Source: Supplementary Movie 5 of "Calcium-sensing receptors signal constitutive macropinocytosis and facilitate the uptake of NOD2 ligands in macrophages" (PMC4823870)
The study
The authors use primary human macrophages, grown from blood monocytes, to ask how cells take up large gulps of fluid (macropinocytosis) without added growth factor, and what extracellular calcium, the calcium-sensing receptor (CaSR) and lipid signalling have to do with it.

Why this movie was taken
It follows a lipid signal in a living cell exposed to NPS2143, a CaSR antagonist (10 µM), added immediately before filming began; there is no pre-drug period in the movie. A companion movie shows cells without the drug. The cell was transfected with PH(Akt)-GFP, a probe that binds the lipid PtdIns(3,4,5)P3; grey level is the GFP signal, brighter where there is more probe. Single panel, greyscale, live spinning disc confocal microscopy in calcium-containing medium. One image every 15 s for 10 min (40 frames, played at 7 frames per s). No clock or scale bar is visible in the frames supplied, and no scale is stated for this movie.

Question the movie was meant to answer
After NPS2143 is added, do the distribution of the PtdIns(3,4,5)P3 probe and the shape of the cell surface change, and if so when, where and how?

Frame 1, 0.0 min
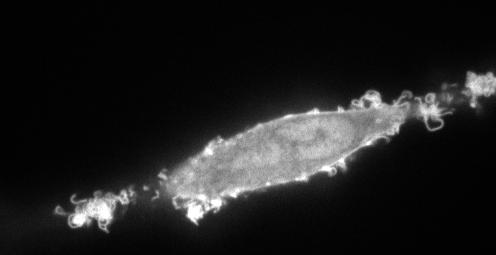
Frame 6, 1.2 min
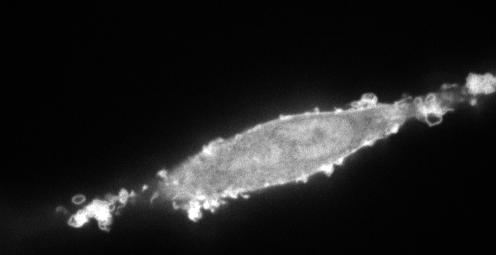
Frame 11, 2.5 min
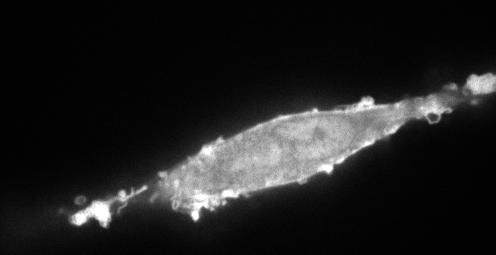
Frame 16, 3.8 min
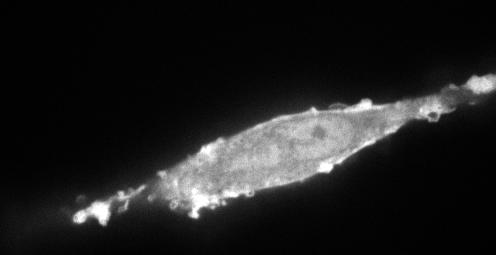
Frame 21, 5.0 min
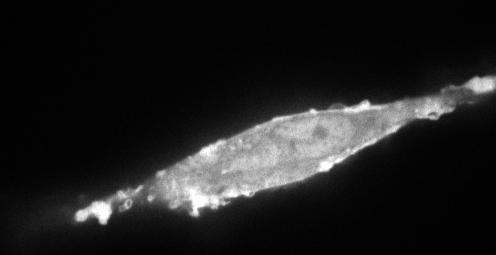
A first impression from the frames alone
Ruffles collapse minutes before the PtdIns(3,4,5)P3 probe leaves the collapsed membrane. Ruffles fold back within 1-2.5 min, yet PH(Akt)-GFP stays bright in the residual folds until about 6.5 min and fades from all of them only after about 7.5 min. When PI3-kinase is inhibited directly, the probe is expected to leave first. The order seen here suggests (inference) that blocking CaSR may stop actin protrusion by an arm that does not need bulk PtdIns(3,4,5)P3 loss, such as Rac/Cdc42 exchange factors or another lipid, with lipid loss secondary. Crumpled, clipped folds could hide an earlier fall.

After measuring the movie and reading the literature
Ruffles stop before their lipid signal fades
In one human macrophage given a drug against the calcium-sensing receptor, surface ruffling stopped within about two minutes, yet at most of the places that could be timed the probe for the ruffle lipid PtdIns(3,4,5)P3 took several more minutes to fade.

Resting human macrophages ruffle constantly. The source paper explains this by a chain from the calcium-sensing receptor (CaSR) through PI3-kinase and other lipids to Rac and actin. If bulk PtdIns(3,4,5)P3 were the direct brake, blocking the receptor should drain it by the time ruffles stop.

Limits first: there is one treated cell, no vehicle, no neutral membrane marker, and no Rac or phosphatidic acid reading in that cell. The order can be seen; its cause cannot be tested here.

The untreated companion movie shows the same cell (image correlation 0.978), ending about one minute earlier judged by ruffle change. It ruffles steadily. After NPS2143, motion drops below its untreated range by 1.5-1.75 min, and outline shrinkage is half done at 2.5 min.

The lipid probe is slower in most places, not all. Of 11 surface regions, 6 show motion falling more than 4 min before the probe; 1 shows a short lag, 2 essentially none, 1 the reverse, and 1 cannot be timed. Three of the six are nearly unclipped. A smooth lower-right rim stays at 1.27-1.28 times cytosol to about 6.5 min before falling; an unclipped upper rim holds 1.13 to 4.5 min, then reaches background; the lower mid rim declines without a clear delay. Saturation and folding alone do not explain retention, and drift, bleaching and defocus do not explain loss.

Against a clean delay, cytosolic probe rises from the start, two right-side regions dim gradually from 2-4 min, and probe contrast was already declining before drug in 7 of 11 regions. Thus 'fades from all folds only after 7.5 min' is too strong, and some later fading may not be due to drug.

As for mechanism, the Rac/Cdc42 probe in one other cell falls in the first post-drug frame, as a fast arm would predict, but it was already falling and sharpness changes at the splice. In other macrophages, a PI3-kinase inhibitor clears the lipid probe at once; many ruffles recede but resume within 10 min. Lipid and ruffling were therefore known to be separable. What remains new is the reverse order after a CaSR antagonist, in this cell. A threshold or local lipid pool within the paper's chain explains it about as well, and an off-target effect is open.

The paper reports both end-points; Figs 4, 6 and 7 and the supplement give no order, and searches found none. The decisive test is several cells with membrane-ratioed lipid, Rac and phosphatidic acid reporters, given NPS2143, vehicle or PI3-kinase inhibitor.

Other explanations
1. The paper's own chain with a threshold or a local, newly made lipid pool: a small early fall stops Rac while bulk probe lingers or shields lipid. FOR: cytosol rises from the start; R430 and 390 fall gradually from 2-4 min. AGAINST: lower-right rim stays at 1.28 to 6.5 min. About 0.4, not excluded.
2. Off-target, solvent or addition effect on actin. No vehicle movie. About 0.2.
3. Crumpling and clipping hide an earlier fall. FOR: left folds clipped; no membrane marker. AGAINST: unclipped upper rim and right-end folds. About 0.1 as sole cause, likely contributor.
4. Pre-existing decline or light. FOR: untreated probe ratio falls in 7 of 11 regions. AGAINST for arrest: untreated motion steady. Likely contributor to the lipid fall.
5. Focus or flattening late. Edge steepness does not fall, but geometry changes after about 7 min. About 0.1. These overlap, so the values need not sum to one.

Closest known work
Nearest opened: PMC8355319. Same: live macrophages, Akt-PH, lipid and ruffling separable. Differs: LY294002 clears the probe immediately, many ruffles recede, ruffling resumes within 10 min. Left as new: the reverse order after a CaSR antagonist, in one cell. PMC4823870 (source, opened): end-points only. PMC4310286 (opened): cites Araki 1996, LY294002 blocks cup closure, not ruffle closure; no CaSR. PMC9630563 (opened): review, CaSR to Rac1/Cdc42, no order. PMC4689489 (not opened, abstract): diacylglycerol kinase zeta, Rac1 and macropinocytosis. The source's ref. 8 on phosphatidic acid did not come up, so it is unread.

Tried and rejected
Drift, bleaching and defocus as whole cause. Clipping as sole cause. Body-opening area and skeleton length: too noisy. Logistic fit to motion failed (t0 -3.6 ± 22), so crossings are quoted. Lower-right rim has no clean untreated baseline because ruffles cross it (0.92-1.44). Isolated ring fades from frame 1 (144 to 63) and is kept as the one reversed region, though it may leave the plane. One thin loop arc holds 109-113 in frames 1-13 while moving in 8 px; later values there are not used as the arc meets the body.

